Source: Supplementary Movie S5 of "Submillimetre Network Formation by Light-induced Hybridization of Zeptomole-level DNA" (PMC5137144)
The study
The authors focus an infrared laser into a droplet containing DNA-modified gold nanoparticles and very dilute target DNA, and test how light-induced force and convection affect DNA hybridization and particle assembly. There are no cells.

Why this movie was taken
It is one of a set comparing target DNA sequences with the same probes. The probes are 30-nm gold particles carrying 12-base poly-T DNA, attached by the 3′ end (probe I) or 5′ end (probe II). The target here is a 24-base alternating sequence (TATA; 100 pM). Other movies use AAAA (complementary), AATT (half-mismatched) or TTTT (mismatched). Single-panel bright-field transmission view, inverted microscope, 100× oil objective, CCD camera at 15 frames/s; no fluorescent marker. The 1064 nm laser (about 43 mW after the objective, spot about 1 µm) is set 37.5 µm from the droplet edge and 24 µm above the coverslip, near the air-liquid interface. Recording starts with irradiation. No clock or scale bar is visible in the supplied frames.

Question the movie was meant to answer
What, if anything, happens to the probe particles with this target sequence during laser irradiation, where and when?

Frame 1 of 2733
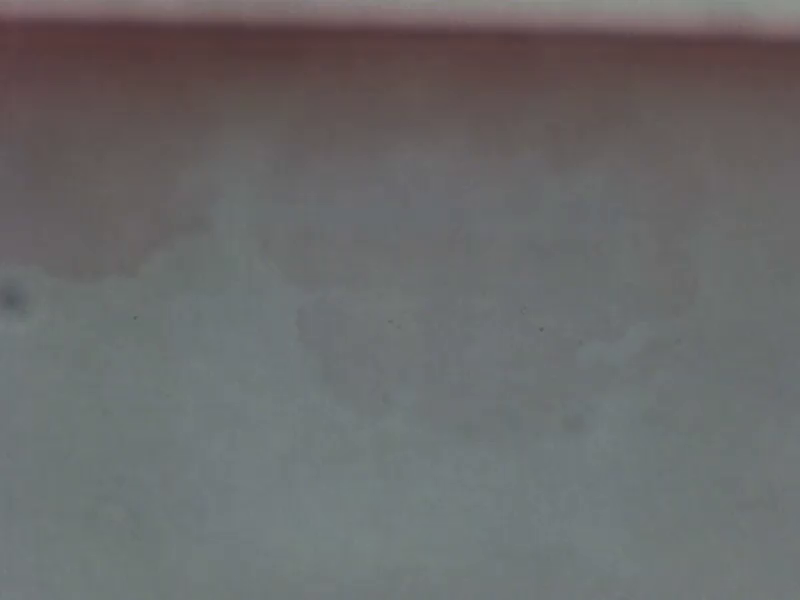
The system is a droplet of 30-nm gold particles, each coated with 12-base poly-T strands attached by the 3′ end (probe I) or the 5′ end (probe II), mixed with 100 pM of a 24-base alternating T/A target. A complementary target such as poly-A can bind a probe of each type through its two halves, and many such bridges link particles into a network. On the alternating target, about every second base faces a T-T mismatch, so bridges should be short-lived; its strands can also pair with one another.

At this dilution encounters are rare. The laser probably helps by pulling particles toward its focus, while mild heating, mainly light absorption by gold and water, may drive convection that delivers more probes and target. The test is whether concentration alone gathers particles, or whether matching sequence is needed to hold them.

Irradiation is just starting, and no compact assembly is visible inside the droplet. Individual probes are too small to resolve. The dark band along the air-liquid edge could be probe enrichment or refraction by the curved surface. Faint, ragged-bordered patches further in may be gold already adsorbed as a film at an interface, and the few specks may be pre-existing clumps or dirt; neither can be credited to the laser.

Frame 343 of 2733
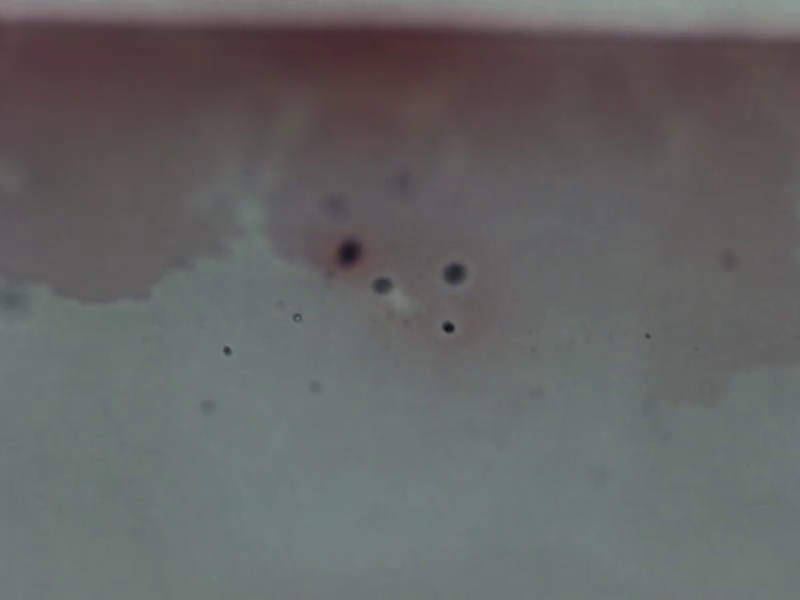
Laser irradiation concentrates material around the focus almost at once, without yet holding it in one lasting assembly. By about 1 s (if playback keeps the 15 frames/s recording rate) a faint gold-like haze and a first small body appear beside a small bright spot, probably the focus, and by 4 s several round bodies are there. From about 14 s a dark body usually sits some 5 µm edgeward of the focus, but its occupant changes: at one moment only haze is left, and near 22 s two bodies touch, become one and drift away. They are probably gold clumps circulating at different depths and growing by sticking together, although microbubbles could also look dark and round.

The gold-like film, previously thought perhaps adsorbed, is at least partly mobile. Its patch near the focus slides along the droplet edge as clear liquid opens behind it, while the patch on the other side stays nearly in place. Surface flow from local heating, perhaps Marangoni-driven, would explain this.

The dark edge zone also deepens near the focus more than on either side, consistent with probe delivery. Weak T/A bridges could help clumps form, but light-induced crowding alone could too.

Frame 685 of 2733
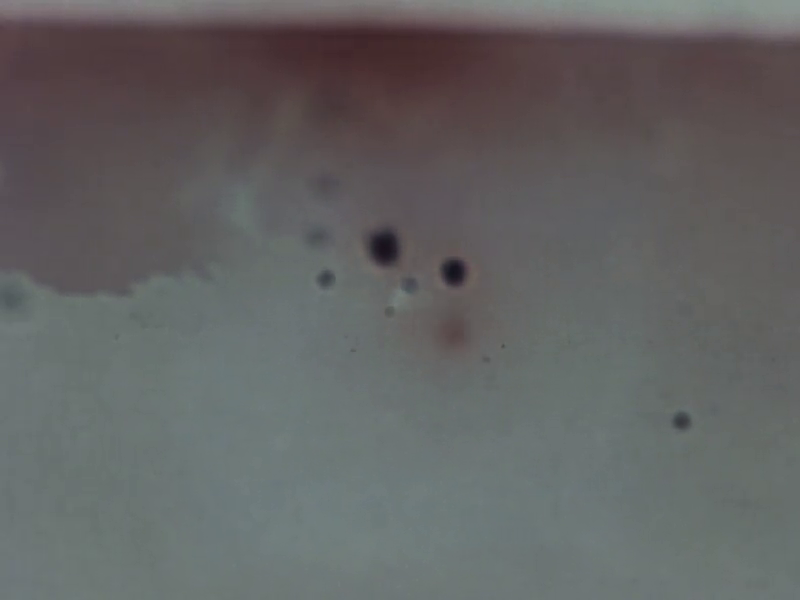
One large body now stays beside the focus while smaller ones keep circulating, so assembly or trapping there has become more lasting. It grows from about 2-3 to 4 µm across its dark core (if the bright spot marks the focus), at least partly by fusion: near 25 s two bodies meet and merge into it, and near 39-42 s an added partner gives an elongated, then bent shape that rounds up within about 1 s. That slow rounding favours clumps of gold over bubbles, which should round up almost at once, and means that newly joined clumps can still rearrange.

It sits about 7 µm edgeward of the focus, too far for a 1 µm trap to hold it alone; a convergent or slow zone of the convection probably retains it. A second dark body is present at the end, but an elongated one touching the focus is only transient. Shifting haze suggests that dispersed probes still arrive.

The film beyond the focus vanishes early and its remnant beside it fades, while the far patch mostly remains. Removed film could feed the clumps, so growth does not yet demonstrate T/A hybridization.

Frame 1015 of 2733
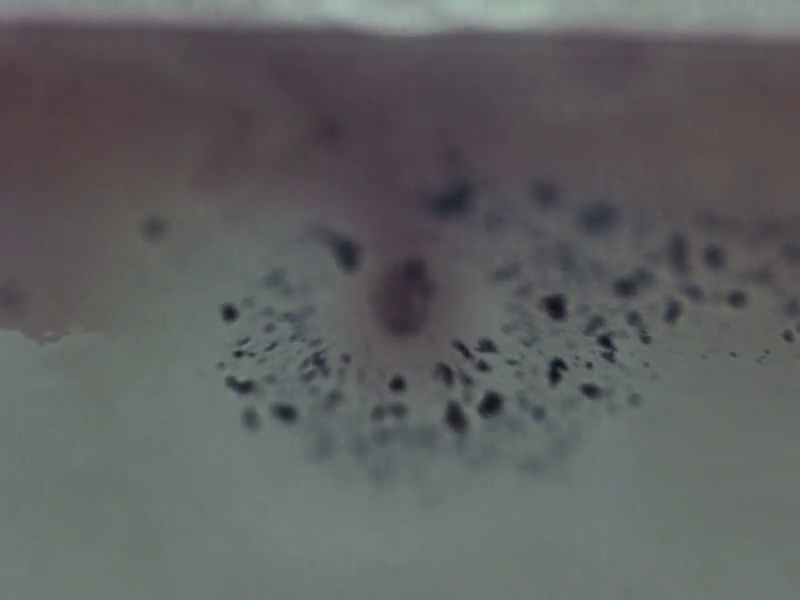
Assembly has passed from slow gathering into an abrupt burst. Until about 60 s one large dark body stays edgeward of the focus while gold-like haze comes and goes beside it. Several smaller bodies then surround the focus, and within about 4 s a swarm of small ones rings a relatively clear zone, with a grey body at its centre. By 68 s many bodies are larger, the ring spans tens of micrometres, and a gold-like, elongated mass occupies the focus.

The trigger is probably feedback: gold entering the focus absorbs light, heats the liquid and strengthens convection, which delivers more gold. Radially elongated bodies suggest fast flow. The reservoir near the edge disperses, the air-liquid border dips slightly and the remaining film is displaced, supporting redistribution of existing gold. A microbubble at the focus could drive similar flow.

The large body loses its stable position, so its retention was temporary. Weak T/A bridges may bind clumps in the cooler surroundings, but crowding, heat-induced aggregation or fragmentation of existing clumps remain possible.

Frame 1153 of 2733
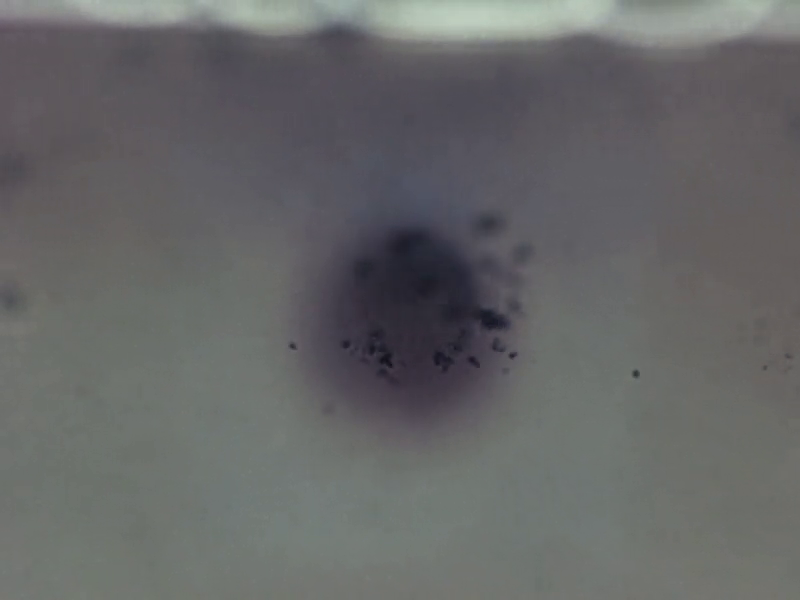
The burst gives way within about 9 s to one central accumulation, as the surrounding swarm thins out and a diffuse, gold-rich body grows over the focus, from about 14 µm across at 69 s to roughly 20 µm at 73 s and nearly 25 µm at 77 s, with a darker core. Some clumps clearly leave: groups shift sideways and toward the edge at about 10 µm/s before fading or exiting, consistent with heat-driven surface flow carrying them outward. Others may have merged into the core, while returning subsurface flow probably supplies dispersed probes.

The sharpest clumps lie in a band parallel to the edge, with blurred ones on either side, so many probably ride the sloping air-liquid surface, rather than circulating freely at different depths as I suggested. The blurred halo would then be suspended gold at another depth.

The halo's tint shifts as if gold particles were coupling closely, though the whole field shifts too. The remaining film is gone and the droplet edge becomes lobed, again suggesting strong flow. T/A bridges may strengthen this mass, but heating and crowding remain sufficient explanations.

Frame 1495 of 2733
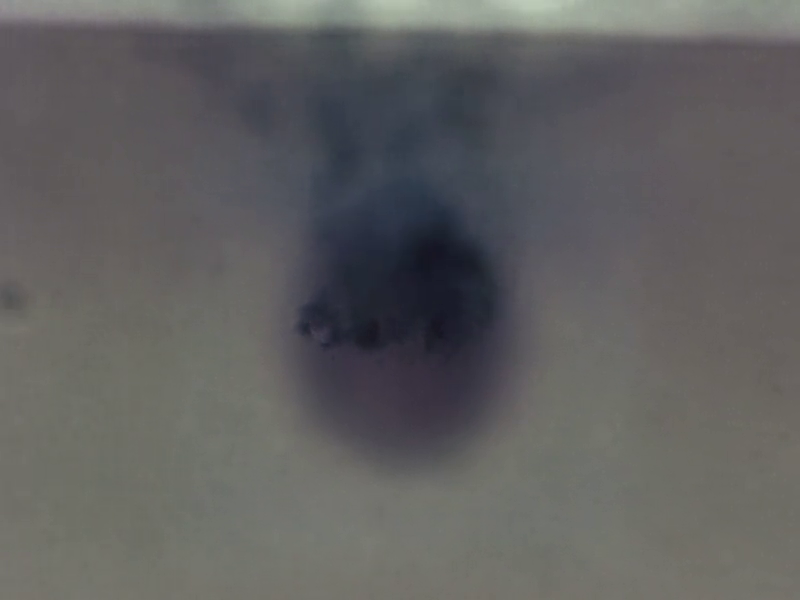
The central accumulation keeps gaining gold for over 20 s, becoming both wider and denser. Its width rises from about 21-24 to 26 µm and its inward border advances about 4 µm, mostly by 83 s, while the core darkens.

The surface clumps repeatedly gather and are shed. Between about 78 and 86 s, roughly every 2 s, small clumps appear along the inward side, join on one flank and are carried round it toward the droplet edge; a ragged, branching cluster at about 84 s is one such crop. Surface flow probably sweeps each crop away while returning flow delivers the next. By 88 s blurred clumps lie edgeward, and by about 100 s a more continuous dark mass with a ragged margin spans the accumulation, so retention now exceeds shedding and clumps seem to stick where they meet.

A cloudy plume thickens between this mass and the droplet edge, probably clumps and suspended gold in recirculating flow. Even relative to clear liquid its tint differs from the inward halo's, strengthening the case for close gold-gold coupling. The edge lobes flatten late, perhaps as surface flow eases. A ring-like body with a bright centre at about 96 s could be a microbubble.

Retention fits T/A bridging in cooler liquid, but coupling shows proximity, not hybridization.

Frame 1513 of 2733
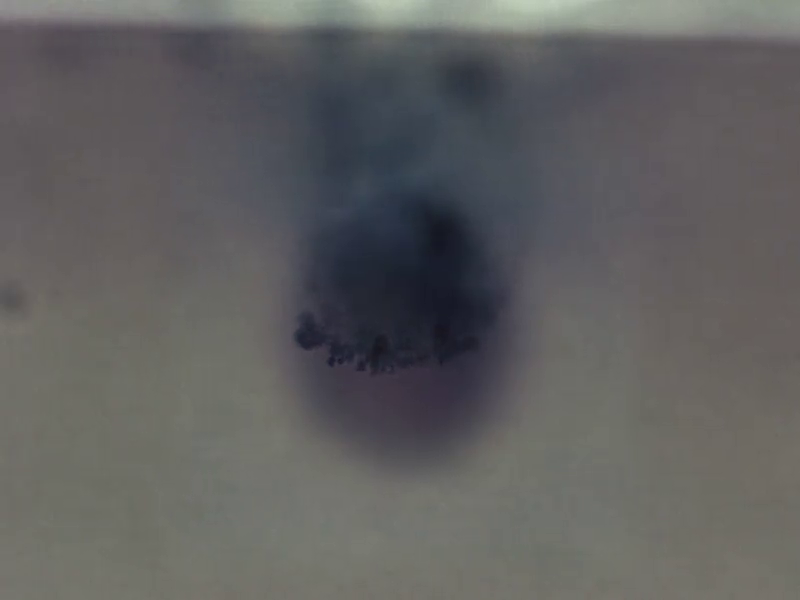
The dark mass now behaves less like a swarm and more like a cohesive aggregate. Within about 0.4 s its ragged inward margin shifts a few micrometres away from the droplet edge and resolves into a fringe of small, joined lumps. Over the remaining 0.8 s those lumps largely keep their arrangement, with a little more fringe appearing along one flank. The cluster at the other end closes from an open form into a compact knot, so clumps probably still settle against one another.

Flow has not stopped. In the plume, one blurred body moves toward the droplet edge while another darkens, so the stationary fringe is probably held by contacts or by the interface. The halo's outer border hardly changes, so the fringe's advance looks like local rearrangement rather than growth of the whole deposit. Part of its sharpening may be lumps entering the focal plane.

Cohesion is compatible with T/A bridges, but packed gold could also stick without hybridization.

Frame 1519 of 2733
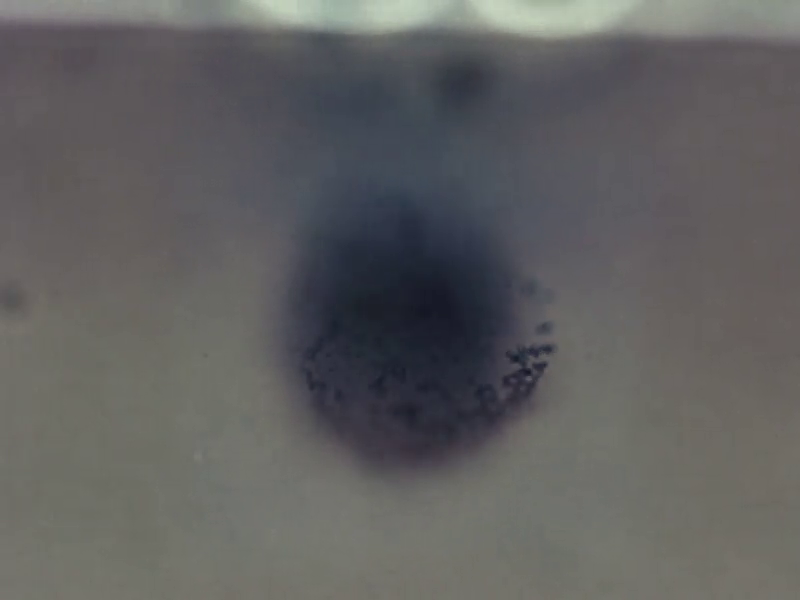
The aggregate loosens abruptly instead of holding together, so my reading of a cohesive, stationary fringe was too strong. Its margin first advances slightly with the lumps still packed. Within the next 0.4 s, the fringe and the compact knot at its end are replaced by small lumps scattered across the inward halo, with an open, branching cluster several micrometres beyond the former flank.

A burst of surface flow, probably Marangoni-driven by renewed heating, could pull the lumps apart along the interface. The air-liquid border bulging into two lobes again supports this, but its deformation could also bring a different set of clumps into focus. The halo's inward border advances by only 2-3 µm and the core stays dark, so gold is probably being rearranged rather than lost.

Clumps on the flank still touch in short chains, so some contacts may survive while others fail. Weak, mismatched T/A bridges would fit that, as would loose crowding without hybridization.

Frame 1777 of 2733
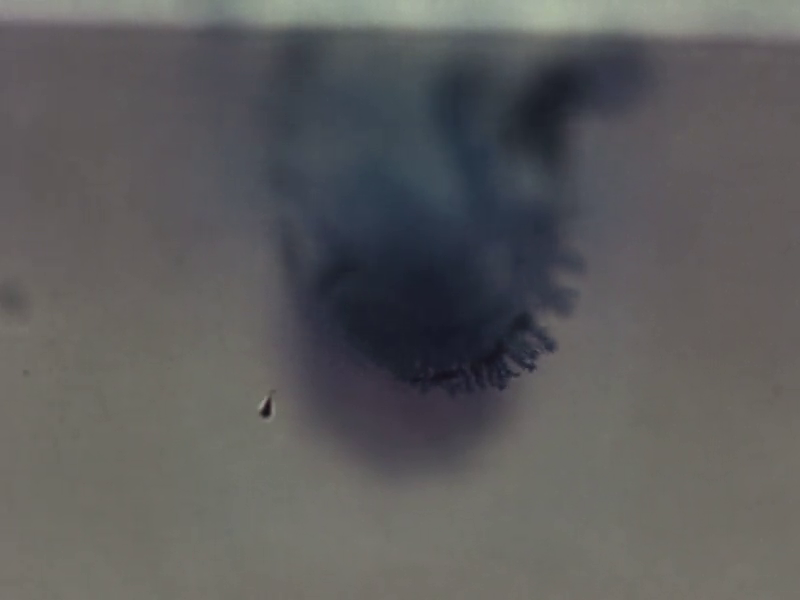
The aggregate first loses part of its surface, then rebuilds as a connected, branching deposit. Within about 0.5 s the scattered lumps draw together on one flank into an open chain, which tears away from the core and travels outward and toward the droplet edge at roughly 15 µm/s, leaving the view by about 104 s. The chain moves as connected pieces, so its lumps hold to each other better than to the core, while surface flow probably drags it off. The lobes at the air-liquid border then flatten, consistent with that flow easing.

A new strand of gold links the core's flank to the droplet edge, and an open network follows there by about 110 s. Lumps then line the core's inward margin as a nearly continuous arc, and by 118 s its flank bears short, outward-pointing, branched fingers a few micrometres long.

Such branching suggests that clumps stick where they first touch, as in diffusion-limited aggregation, although flow could also align them. The fingers lie on the same flank as the thickening plume, probably their supply. The halo's outer border barely moves, and its tint still differs from the plume's, suggesting less tightly coupled gold.

T/A bridges may provide the stickiness, but heat-weakened DNA coats or crowding could too.

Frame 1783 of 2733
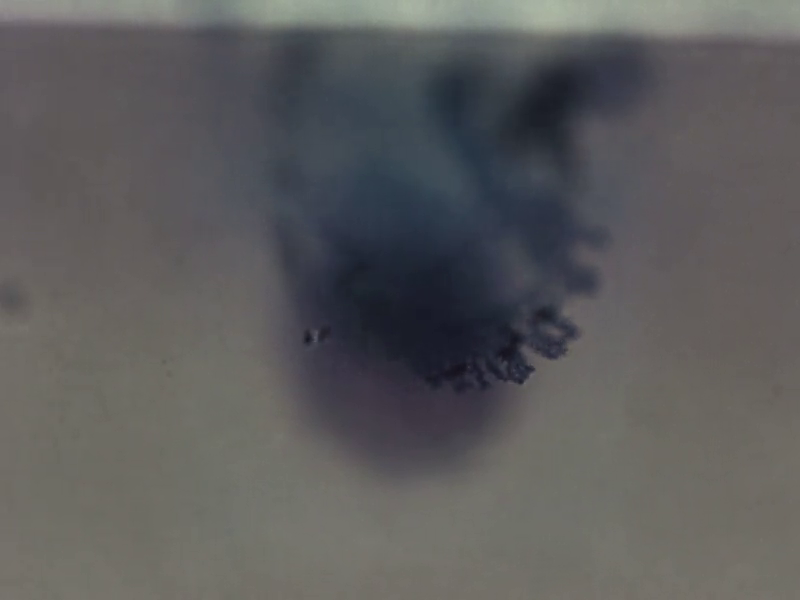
The branching deposit is flexible rather than frozen: its fingers bunch into a few compact lumps that stay joined to the mass. This happens within about 0.3 s at most. The evenly spaced fingers along the inward margin draw together, leaving clear gaps between them, and the outermost group closes into a loop about 5 µm across. The blurred fingers further along that flank also shift outward by a few micrometres.

The halo and most of the plume hardly move, so a surface-borne layer is probably sliding over suspended gold, driven by a brief flow or capillary pull. Meanwhile the speck that lay outside the halo is swept from inward liquid to the halo's opposite margin at roughly 30 µm/s. It heads for the core as the fringe shifts away along the other flank, so liquid is converging on the focus from the droplet's interior, as a convective return flow would.

Fingers that can fold and bunch weaken my diffusion-limited reading, since clumps evidently rearrange after contact. Weak T/A bridges would permit this, but so would loose, non-specific sticking.

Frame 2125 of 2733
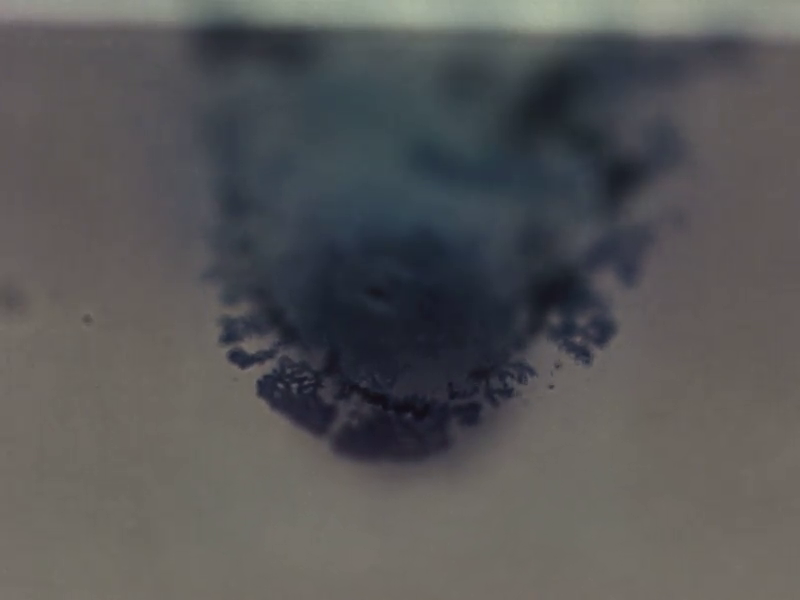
The deposit sheds its bunched fringe, then passes into sustained growth on both flanks. At about 119 s the fringe lifts off the core as a connected flap, opening a clear gap of some 10 µm while one end stays hinged at the flank. By about 120 s the flap is stretched into a loop that breaks toward the droplet edge. A strand and an open cluster remain hinged until about 124 s, then drift off and are gone by 127 s. Contacts among clumps therefore outlast those to the core under the pull of surface flow.

A new branched fringe lines the inward margin from about 125 s. From about 130 s clumps beyond it broaden over roughly 10 s into two sheet-like plates, about 10 to 20 µm wide, joined to the mass by lacework, while the opposite flank also grows branches. The whole deposit widens from about 32 to 47 µm.

The plates cover most of the halo, so suspended gold there probably feeds them, although they may partly mask it. Their smooth outer rims follow the halo's border, perhaps marking the limit of convective supply.

Growth on both flanks corrects my one-sided supply idea: recirculation probably delivers gold from either side. Attachment now outpaces loss, compatible with many weak T/A bridges acting together, but non-specific sticking remains sufficient.

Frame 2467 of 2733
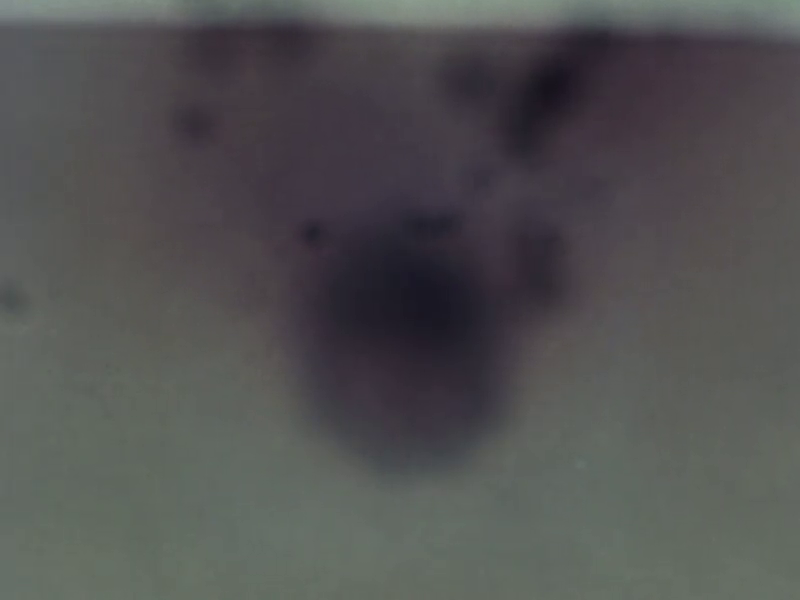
The deposit loses its surface structure abruptly, probably because the laser is switched off. Before that only one flank fails: by about 145 s its network swings outward, and by 149 s it lies near the droplet edge, leaving faint debris, while the inward plates split and rejoin but stay attached and then barely change for several seconds.

At about 153.4 s the whole deposit moves within a third of a second: the plates close up, then retreat toward the core, blur and lose their branches over about 4 s. The movies of the other three targets change at nearly the same moment, the complementary and half-mismatched ones within the same third of a second. A shared experimental switch explains this better than a chance rupture, although the end of irradiation is not marked in the view. The open plates and lacework therefore seem to have been spread out by laser-driven flow, and relax without it.

The mass narrows from about 45 to 30 µm by 164 s while its inward limit retreats about 3 µm. The plume's distinct tint fades even relative to clear liquid, as if closely coupled gold had dispersed or left. The air-liquid edge stays fairly sharp until about 160 s, then softens, so some later blur may be defocus.

The surface layer needs the laser; whether the core does is not yet shown.

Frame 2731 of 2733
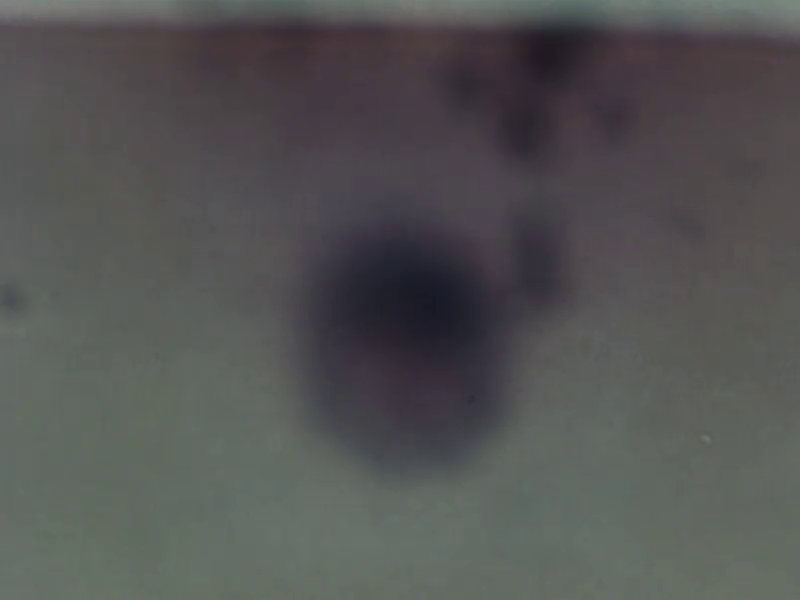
The system settles into a quieter state, probably with the laser off: a compact gold-rich mass about 25 to 30 µm across persists near the former focus while the liquid between it and the droplet edge slowly clears. The mass keeps its position and inward limit for nearly 18 s and fades only slightly, so the reversibility applies to the surface layer, not to the core.

Two clumps leave the core's edgeward margin. The elongated one joins or passes under the dark strand near the edge within about 6 s, while the small one drifts roughly 13 µm edgeward over about 12 s, blurring and then disappearing, probably by leaving focus. This pace, near 1 µm/s, is more than tenfold slower than the transport seen during irradiation and could be the ordinary edgeward flow of an evaporating droplet. Meanwhile the strand breaks into partly separate lumps.

If light and heat-driven inflow have ended, steady supply no longer explains the core, so its gold is probably bound together or stuck to a surface; its blur hides any internal network. In the companion movies the complementary and half-mismatched targets leave a similarly dark core, but the mismatched target leaves only a faint one. Sequence therefore seems to matter for what is retained, although one movie each cannot show that T/A hybridization holds it.

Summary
Laser forces and heating probably work together here: heat-driven flow delivers dispersed gold probes, crowding brings them together, and weak T/A bridges or non-specific sticking may hold them. Haze and a small body appear at the focus by about 1 s, and one dark body later stays edgeward of it, growing to about 5 µm, partly by fusion. At roughly 63–68 s many clumps abruptly surround the focus. Within about 9 s the swarm thins and a gold-rich mass grows to some 25 µm, then widens and darkens through 100 s while surface clumps are shed every 2 s or so at first. Its fringe scatters at about 101 s and is partly torn away, rebuilds by 118 s into branched fingers, and peels off again at 119 s. Plates spread across the inward halo from about 130 s. At 153.4 s the surface structure collapses, nearly when the other targets' movies also change, so the laser was probably switched off. A compact mass about 25–30 µm across persists to 182 s.

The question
With the alternating target, probes do accumulate during irradiation, but late. Frame 1 has no central mass, and a dense core is sustained only from about 65 s; frames 1513 and 1783 (101 and 119 s) show joined, branching clumps, and frame 2731 shows a surviving mass. Accumulation centres on the focus, with further gold toward the droplet edge. The companion movies place this between the extremes: a dense core forms by about 3 s with the complementary target, 10 s with the half-mismatched one, and 128 s, much fainter, with the mismatched one. At 30 s the first two have dense cores, while this target and the mismatched one have almost none. The surviving core is nearly as dense as with the complementary target and several times denser than with the mismatched one. Sequence thus appears to set the delay and what is retained, which fits weak T/A bridging. It is not proof: there is one movie per target, this droplet began with a gold-like film the others lacked, and clumps gather even with the mismatched target. In a related gold-and-microparticle system, light-induced assemblies formed whether or not the DNA matched (PMC11877512).

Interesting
First, assembly is slow for about a minute, then bursts. This could mean that absorbing gold and convection reinforce each other past a threshold, or that a microbubble nucleates. In another DNA-coated gold system, aggregation raises near-infrared absorption and heating then disassembles it (PMC11240255). The timing is clear; the cause is uncertain. Varying laser power and probe concentration, with tracer beads and temperature mapping, would test it.

Second, the surface layer breaks, folds and reforms under irradiation and relaxes when the laser probably stops, while the core persists. Flow seems to shape the surface, and cohesion or adhesion to hold the core. I am fairly confident of the behaviour and of the shared switching time, but not of the bonding. Recording the shutter, then warming or adding competitor DNA after irradiation, would test both.

Third, the inward halo and edgeward plume differ in tint even when compared with clear liquid, and the plume's tint fades with the surface layer. They may hold gold at different coupling distances. Confidence is moderate for the difference and low for its cause, because depth differs. Local extinction spectra with depth-resolved imaging would test it.

